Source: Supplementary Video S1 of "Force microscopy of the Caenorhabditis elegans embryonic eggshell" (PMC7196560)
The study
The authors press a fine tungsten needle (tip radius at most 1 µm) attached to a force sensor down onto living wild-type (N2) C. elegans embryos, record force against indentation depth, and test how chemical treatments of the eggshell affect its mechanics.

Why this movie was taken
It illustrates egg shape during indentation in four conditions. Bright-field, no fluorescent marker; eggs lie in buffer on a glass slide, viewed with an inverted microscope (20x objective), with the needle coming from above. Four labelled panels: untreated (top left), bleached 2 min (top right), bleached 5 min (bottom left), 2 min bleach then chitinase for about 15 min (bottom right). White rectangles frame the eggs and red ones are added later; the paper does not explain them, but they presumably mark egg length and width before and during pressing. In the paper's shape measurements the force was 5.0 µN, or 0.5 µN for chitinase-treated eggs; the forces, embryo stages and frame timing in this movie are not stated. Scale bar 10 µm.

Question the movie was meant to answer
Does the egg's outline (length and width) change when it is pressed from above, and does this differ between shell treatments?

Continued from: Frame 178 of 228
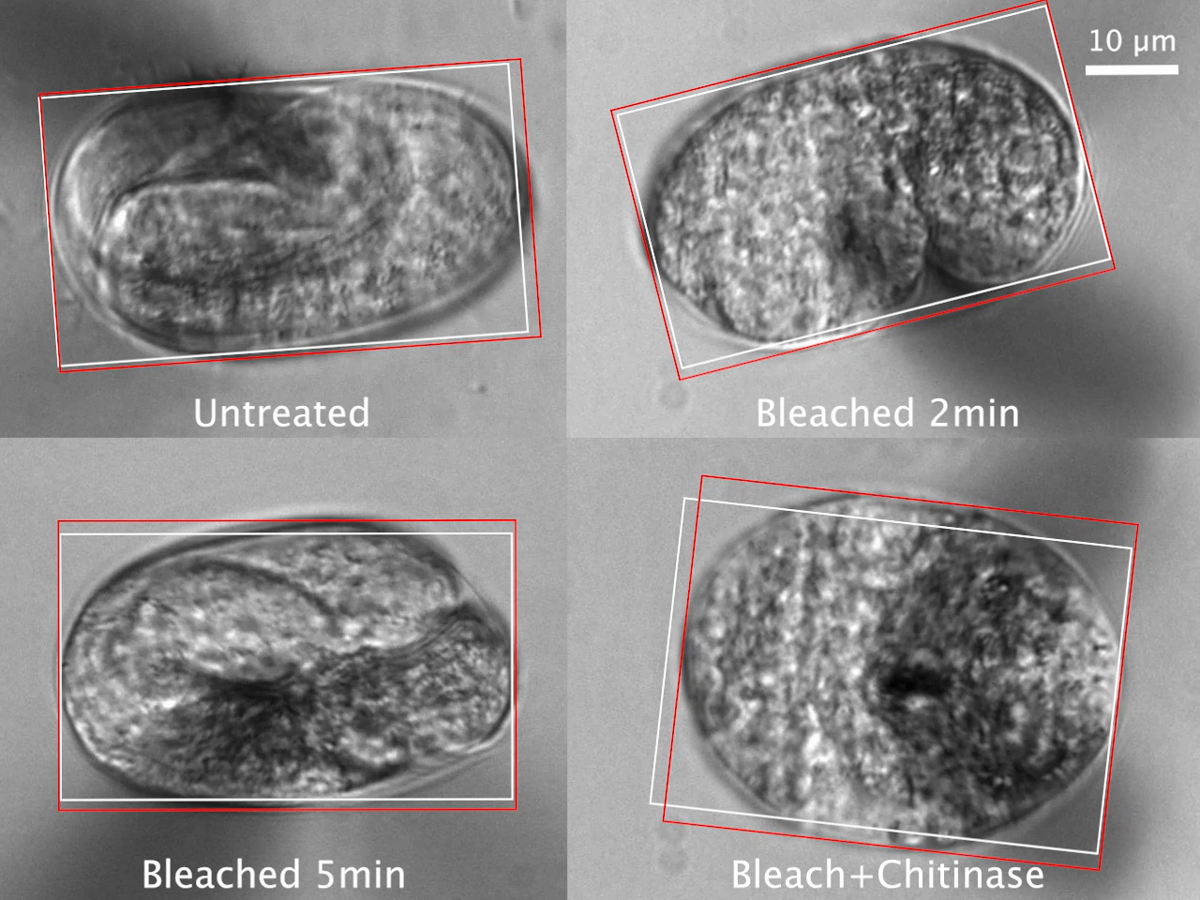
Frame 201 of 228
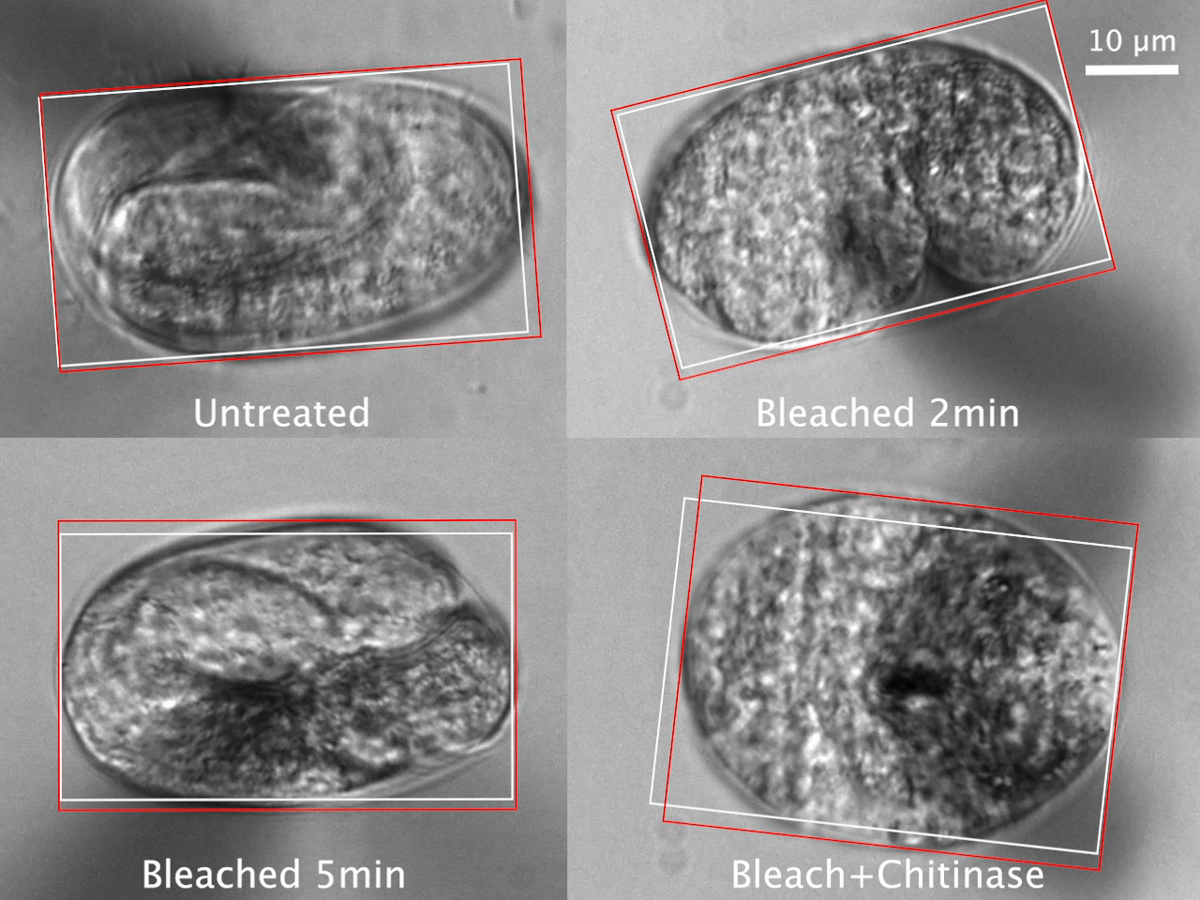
No egg changes over this interval: the shells, folds and even individual granules stay in place, because all four panels are paused at their pressed shapes. The images therefore cannot show whether the shells hold steady, creep or spring back once unloaded. In the study's other movie, an egg of unlabelled treatment bows out by several micrometres and returns close to its resting outline when the needle retracts, so recovery is possible, but it is untested in these four.

The held shapes do allow a comparison. The chitinase-treated egg goes from about 1.5 to 1.3 times as long as wide, and its boxed area grows by about 10%, against about 6–10% in the other three. The untreated egg's figure is inflated by box placement; its shell edge suggests only about 2%. The chitinase-treated egg therefore differs from the 5 min-bleached one in its change of shape more than in area gained. If its contents kept their volume, it must have become thinner or dented from above, which this view cannot show.

The closest control is the 2 min-bleached egg, which widened by about 6% against 13% here, fitting a stiffening role for chitin. The support is limited: it is one egg per condition, with different stages and unstated forces.

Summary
The C. elegans eggshell encloses a soft, nearly incompressible embryo and its fluid. When a needle dents the shell from above, the displaced contents must push it outward elsewhere, depending on its shape, its stiffness and the load. The panels play in turn, pausing before and after each press; times are frame numbers, since the real timing is unstated.

The untreated egg barely spread (frames 20–25), while its folded embryo visibly rearranged. The 2 min-bleached egg yielded in even steps over frames 46–59, mainly bowing out on both sides of its larger body half. The 5 min-bleached embryo shifted inside its shell a few steps before its flanks bowed, and both then moved together until about frame 100. The chitinase-treated egg spread from frame 123, about 6% wider by frame 146, then also shortened and became rounder until frame 169, with a compact dark spot near its middle, probably the tip or dent. Dark zones that spread inside the eggs are mostly the needle's shadow coming toward focus. Loss of chitin probably let the last shell bend more easily. No egg visibly ruptured, and none was seen unloading.

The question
Partly. Every outline changed. By the added boxes, judged against the resting shape, the untreated egg gained about 2% in length and 3–4% in width (frame 51), but following its shell edge gives only about 1% for each, because its resting box cut inside the shell. The 2 min-bleached egg gained about 2% and 6% (frame 96), and the 5 min-bleached egg about 1% and 9% (frame 146). The chitinase-treated egg widened by about 13% and shortened by 2–3% (frame 201), and its shell edge gives the same values. Responses therefore differed between these eggs, in the order expected if treatment softens the shell. The movie cannot show that treatment caused this: there is one egg per condition, at different stages, with unstated forces and needle depths.

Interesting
First, both bleached eggs widened with little lengthening, and the chitinase-treated egg even shortened. Shell curvature could explain this, or chitin could be stiffer in one direction. I am fairly confident of the pattern but not its cause, since rolling, tilting or a deeper dent could contribute. Side-view imaging at matched depth and a shell model with equal stiffness in all directions would separate these.

Second, the 5 min-bleached embryo's folds shifted before the shell clearly yielded. This may be muscle twitching, which would mean the embryo survived bleaching; an unpressed embryo labelled as living and twitching in the study's other movie also shifts its folds. Confidence is low, because the folds here never return to an earlier arrangement and the needle could be pushing them. Filming unpressed bleached eggs, with muscle paralysed in some, would test it.

Third, the chitinase-treated egg spread without visible leakage. In other work, embryos stripped of the vitelline and chitin layers remain impermeable and can still develop (PMC5603424), so the permeability barrier may have held here without intact chitin. Confidence is low, because small leaks would be invisible here and the egg's remaining oval shape suggests incomplete digestion. Pressing eggs in a dye that the barrier excludes, with a chitin stain and hatching counts afterward, would test it.

